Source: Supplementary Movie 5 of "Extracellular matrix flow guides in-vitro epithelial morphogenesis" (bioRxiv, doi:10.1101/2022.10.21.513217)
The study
The authors grow confluent monolayers of human pluripotent stem cells, add growth medium with or without diluted Matrigel (an extracellular matrix mixture), and film the cells and the matrix to study how the two affect each other.

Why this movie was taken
It is part of the work on structures at the apical cell surface. Left panel: control, without Matrigel. Right panel: 10% Matrigel, about 24 h after it was added. Green is ZO1, a tight junction protein tagged with mEGFP, which outlines the cells. White is F-actin, labelled live with SiR-actin; the authors use apical F-actin foci to follow microvilli. The arrow at the right, labelled "Dome direction", points down towards a dome, a raised structure in the monolayer. Live confocal microscopy; the methods give a 20 s imaging interval. The printed clock (hh:mm) runs from 00:00 to 00:05, about 5 min. A scale bar is drawn but its length is not stated.

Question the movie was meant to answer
How do the apical F-actin structures move over a few minutes, and does their movement differ between control and Matrigel conditions?

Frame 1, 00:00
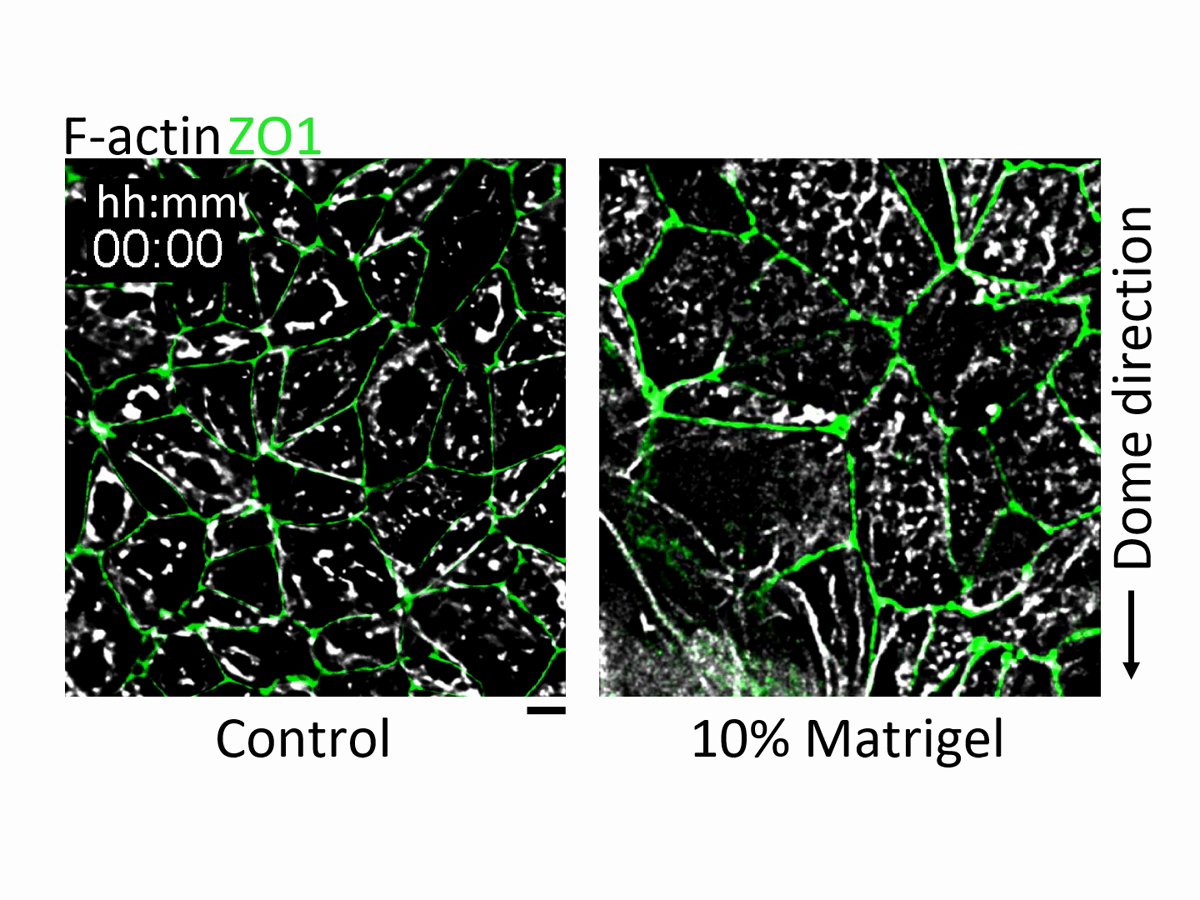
Human pluripotent stem cells in these monolayers form a polarized epithelium: ZO1 belts seal neighbours together and mark the rim of each apical surface, where the junctions couple to contractile actin. Inside that rim, actin bundles support microvilli. Seen end-on, a microvillus or a cluster of them appears as an F-actin focus, although actin patches or small ruffles could look similar. In other epithelia, microvillar actin turns over continuously, and cortical flow can carry the protrusions across the surface. The movie asks whether these foci wander, flow or stay put over five minutes, and whether a day with Matrigel changes that.

The two epithelia already differ. Control cells are compact, with thin, continuous ZO1 outlines, and their apical actin gathers into a few coarse clumps, arcs and rings, leaving much of the surface bare. Matrigel-treated cells mostly have wider apical outlines and many finer foci dispersed across them, in places joined into short chains. Their ZO1 thickens at several vertices, suggesting junctions under load, though tension is not measured here. Toward the dome, long actin bundles run roughly along the dome axis, probably in stretched cells; the hazy patch there probably reflects tissue curving out of the focal plane. Motion cannot be judged yet.

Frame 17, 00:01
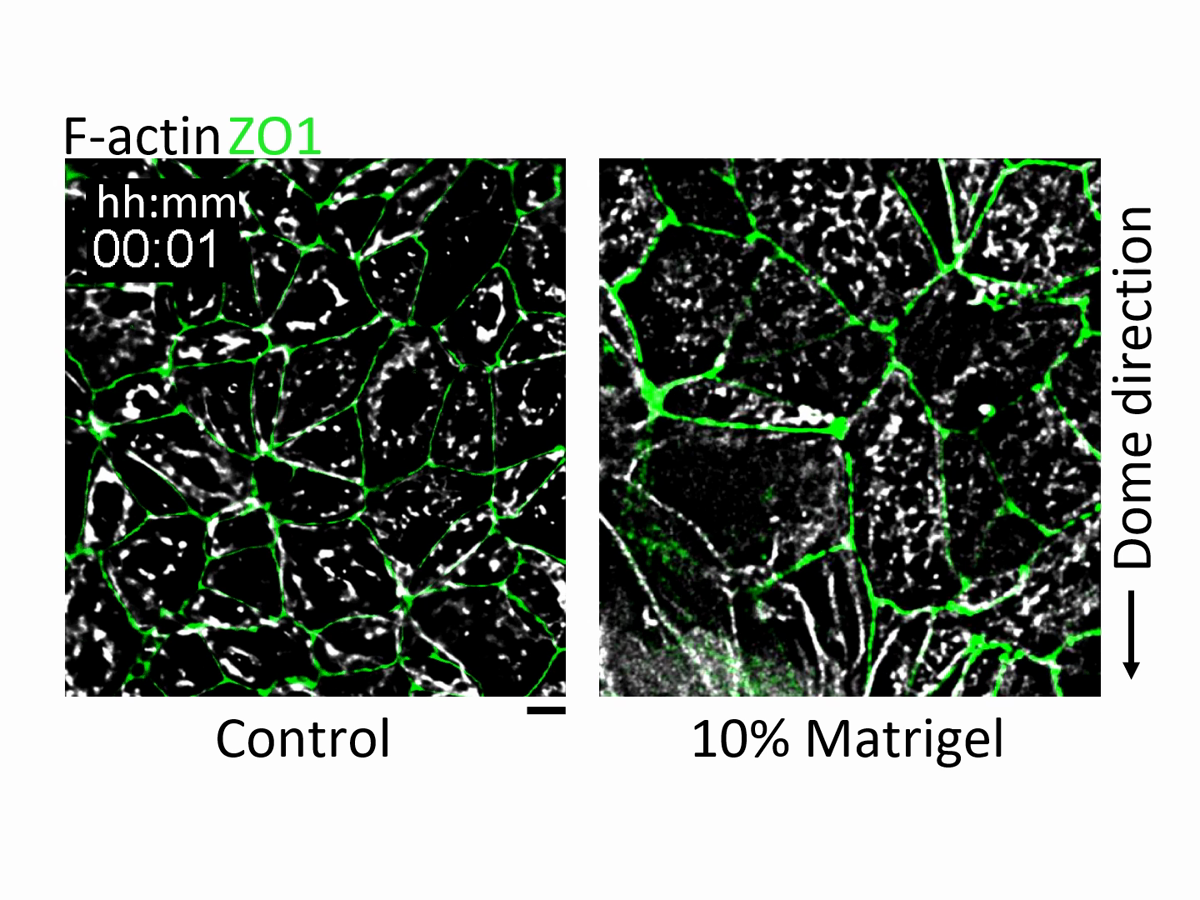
Within about a minute, the Matrigel-treated cells rearrange their apical actin, while control cells largely hold theirs in place. In control, the same arcs, rings and clumps keep their shape and position inside nearly unmoved ZO1 outlines. In Matrigel, many foci can still be matched, but their local arrangement has changed more. In the broad cell farthest from the dome, scattered dots have shifted into new positions without joining much; in the cell beside it, across a faint, broken ZO1 line, they have joined into short branching chains. The long central cell began with the most connected meshwork, and this has partly broken into separate clumps and rods.

Their ZO1 belts keep the same neighbours and shift only slightly, so whole-cell drift does not explain the regrouping. Microvilli may be sliding and clustering as the underlying actomyosin cortex contracts or flows, or foci may be disassembling and reforming; a small focus shift could add to the apparent changes. No common direction toward the dome is evident, since the slight dome-ward shift in the long cell is mostly shared with its belts. The long bundles near the dome persist, suggesting they are more stable than the foci.

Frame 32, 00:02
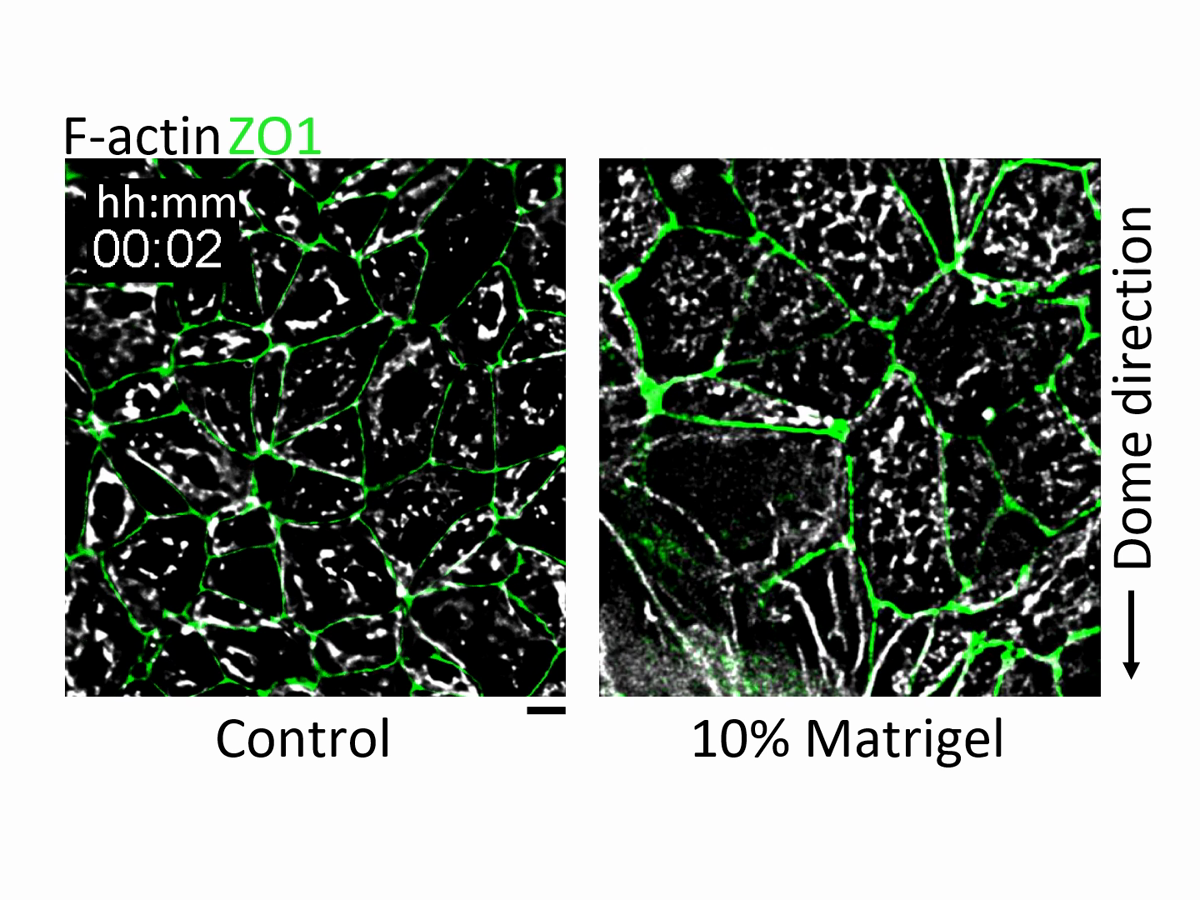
Matrigel-treated cells keep remodelling their apical actin, and each surface changes in its own way. In the long central cell, the looped network opens further into separate dots and short rods as its finer links fade, while several thick clumps remain recognizable from a minute ago. The broad cell farthest from the dome carries its foci in a new arrangement of dots and short branching chains, and its neighbour has linked more of them. ZO1 belts keep their neighbours and move little, so most of the remodelling occurs within each apical surface. Microvilli are probably sliding and regrouping on a mobile cortex, or turning over; sampling a minute apart cannot separate these. No drift toward the dome is shared by all cells, but foci in the long cell again edge toward it, now slightly ahead of that cell's belts, while those in the cells farther back and to its side shift a little the other way.

Not all Matrigel actin is so labile: the dense clump beside the thick ZO1 vertex and the long bundles near the dome persist. A few more bundle segments are resolved there although the haze has barely thinned, probably because the curved tissue shifted relative to focus. Control arcs, rings and clumps remain recognizable with only small changes in shape, consistent with a less mobile or more tightly anchored apical cortex.

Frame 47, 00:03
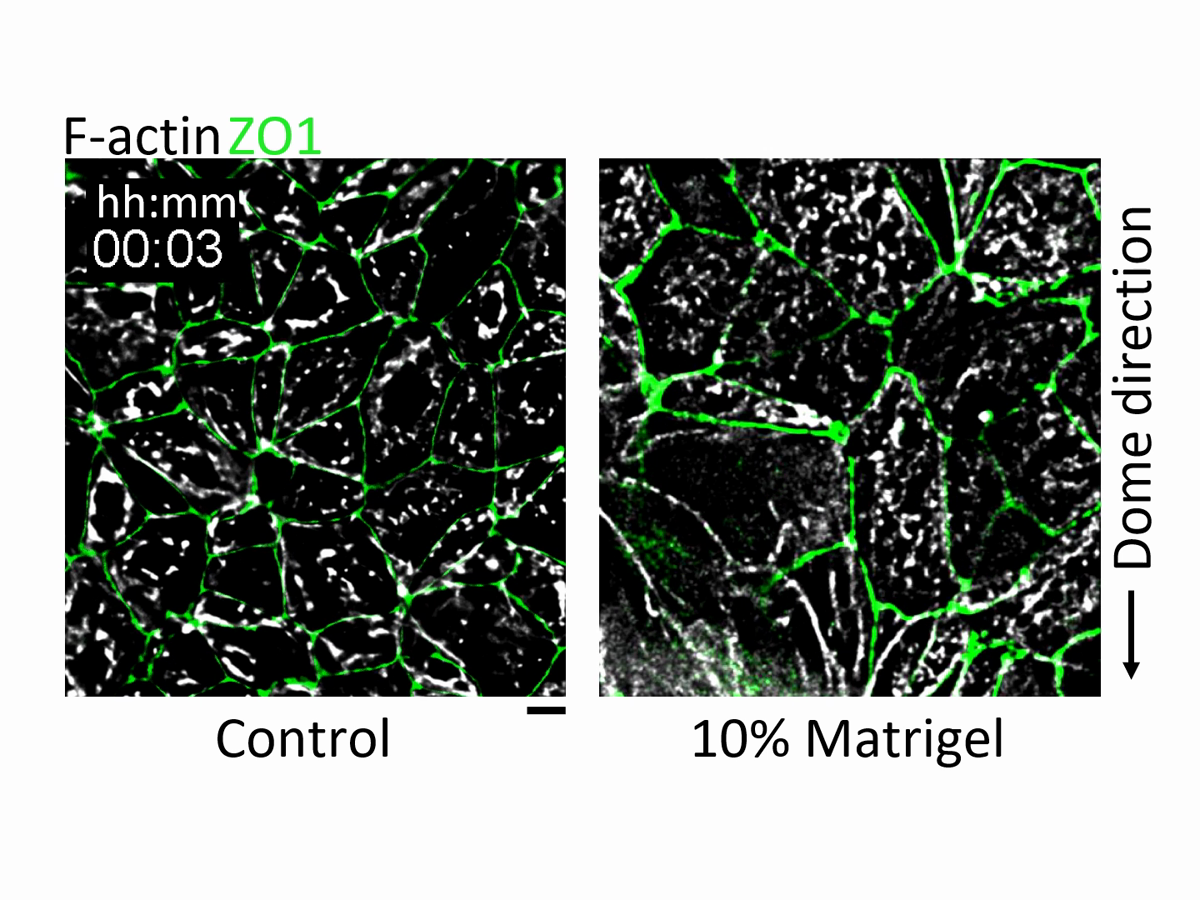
Matrigel-treated cells continue to reshuffle their apical actin, and each cell appears to do so in its own way. In the broad cell farthest from the dome, foci have gathered into a denser, branched patch toward one side, while others remain as separate dots and rods; its connected patches are clearly larger than a minute ago. The long central cell shows no matching gain: its thick clumps and loops persist in changed shapes while the thin links between them stay sparse. That unevenness suggests local cortical contraction or flow within each apical surface, probably pulling microvilli together in some places, though local turnover could look the same. Foci in the long cell continue to creep toward the dome, by now nearly a fifth of the drawn scale bar, somewhat more than that cell's belts. The broad cell farthest from the dome shows no such drift.

ZO1 belts keep their neighbours, and the actin clump beside the thick vertex persists, so junction-associated actin outlasts many foci. A few ZO1 vertices look more open, but a slight focus change could explain this. Control rings and arcs mostly hold their shape and place, although the largest oval array has thinned into an uneven arc and the ring in a neighbouring cell is less regular.

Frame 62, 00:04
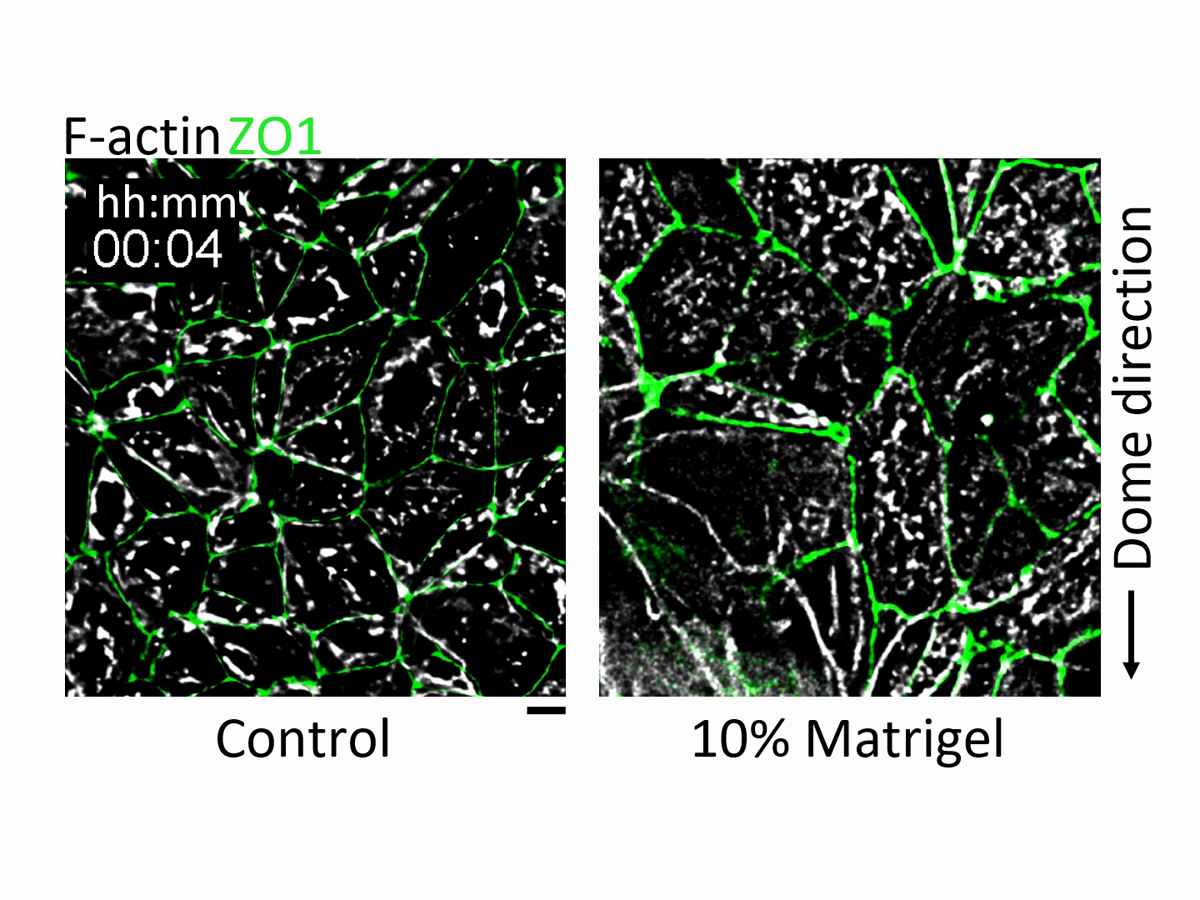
Matrigel-treated cells keep regrouping without a common programme. In the broad cell farthest from the dome, the branched patch of a minute ago has rearranged into roughly parallel rods and chains, about as clustered as before. The long central cell keeps its thick clumps and central chains, with little net change in how many foci are joined. The cell beyond the fan of junctions farthest from the dome has formed a denser patch. Since 00:00 the broad cell has gained connected actin while the long cell has lost its fine links; a uniform focus change would not readily produce such opposite trends, though local tilt could contribute. Local contraction or flow of the actomyosin cortex could move microvilli in this way, but neither myosin nor single microvilli are followed here.

ZO1 belts keep their neighbours, but this part of the tissue is not still. A bright, round actin spot beside the long cell has crept about a quarter of the drawn scale bar toward the dome since 00:00, and the long cell's foci have moved nearly as far, ahead of most of that cell's belts. Actin in the narrow wedge-shaped cell has loosened into strands, so even junction-side accumulations can reshape. Control rings and arcs stay in place, with slow changes in outline.

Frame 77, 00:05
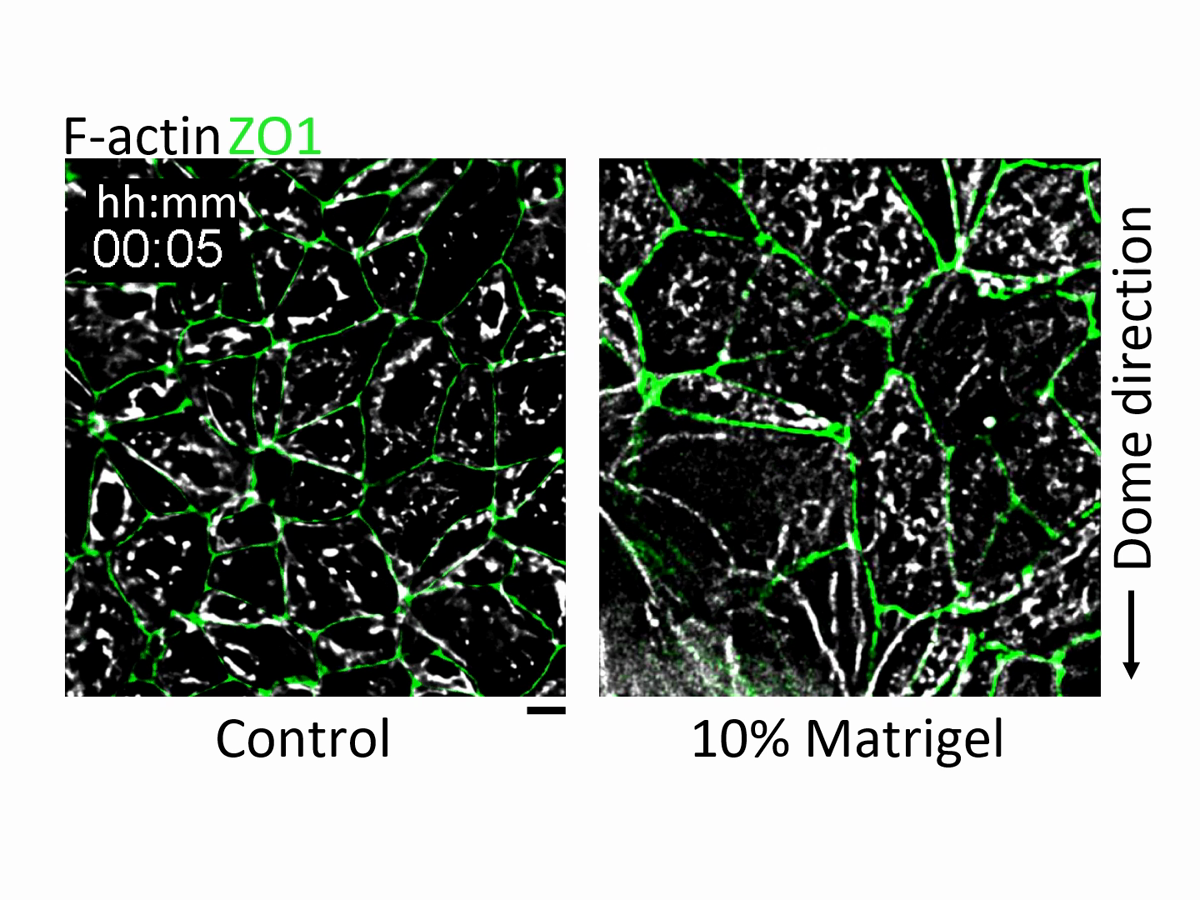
Matrigel-treated cells end the movie still remodelling. The broad cell farthest from the dome has drawn foci into a ring-like cluster on one side, its most joined state so far. The long central cell keeps thick chains around its middle, but the links between them have thinned, leaving barer cortex. Over five minutes the broad cell has thus gathered its foci, while the long cell's meshwork has broken into fewer, separate clumps; neither has settled. Local cortical contraction or flow could do this, though turnover remains possible at this sampling, and a small focus or tilt change could contribute.

The foci of the long cell also creep toward the dome in every interval, by about a quarter of the drawn scale bar in all, roughly twice as far as its ZO1 belts. This resembles a slow apical flow relative to the junctions, on top of a smaller shift of the tissue, although a curved surface moving through focus could mimic part of it. The cells farthest from the dome show no such heading.

The round actin spot, which has moved the same way, the wedge-cell clump and the long bundles all persist. Control rings and arcs have moved only with their belts and remain recognizable, although some have thinned or become uneven. The Matrigel surface is therefore more mobile in these two fields, but its cause is not tested here.

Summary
Human pluripotent stem cells form a polarized sheet here. ZO1 belts seal neighbours together and frame apical surfaces whose F-actin foci probably include microvilli or clusters of them. At 00:00 control cells carry coarse clumps, arcs and rings, while Matrigel-treated cells are mostly wider and spread many finer foci across their surfaces. The treated cells then regrouped their foci within each minute, differently from cell to cell. The long central cell began with the most connected meshwork and lost its fine links, leaving fewer, thick clumps by 00:05. The broad cell farthest from the dome went the other way: dots gathered into a branched patch by 00:03 and a ring-like cluster at 00:05. In the long cell the foci also crept toward the dome in every interval, about a quarter of the drawn scale bar in all and roughly twice as far as its ZO1 belts. Belts kept their neighbours, and long bundles near the dome persisted, so much of the change lay within apical surfaces. Local contraction or flow of the actomyosin cortex could do this, but turnover fits too. Control actin changed more slowly: one large oval array thinned into an uneven arc, and a ring became irregular by 00:03.

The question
The movie answers partly. In Matrigel, apical foci regroup within about a minute; 00:00 to 00:01 shows this, and 00:02 to 00:03 shows the broad cell gathering its foci. Movement toward the dome is steady in the long central cell from 00:00 to 00:05 but is not shared by the cells farthest from the dome. In control, most clumps, arcs and rings can be recognized from 00:00 to 00:05 and move only with their junctions. Among small foci of similar size, 65 of 84 in control could be followed through all six images, against 38 of 104 in Matrigel, so finer structure alone does not explain the difference. Sliding, clustering and turnover cannot be separated in images a minute apart. One field per condition, different starting structures and slight focus or tilt changes on curved tissue prevent attributing the difference to Matrigel. The matrix itself is not imaged here, so whether the creep relates to matrix movement is untested.

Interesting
First, several control cells arrange actin as rings or arcs around bare centres. These could be microvilli excluded from a central domain, or membrane folds. The pattern is clear; its identity is uncertain. Ezrin and cilium staining, with scanning electron microscopy, would test it.

Second, a round actin spot persists in a Matrigel-treated cell, at the end of a faint ZO1 line, and drifts about a third of the scale bar toward the dome. ZO1 is strong there at 00:00, but actin dominates later. It could be a midbody remnant beside a young junction, or a junctional end. Persistence is fairly certain; the ZO1 loss could be focus. Midbody markers and longer z-stacks would help.

Third, long actin bundles beside the dome persist while foci elsewhere regroup, suggesting separate actin pools. The bundles might bear load along the curving sheet, or be folds or basal fibres seen obliquely. I am moderately sure of their stability, not their role. Depth-resolved imaging, laser cutting and myosin inhibition would distinguish these.

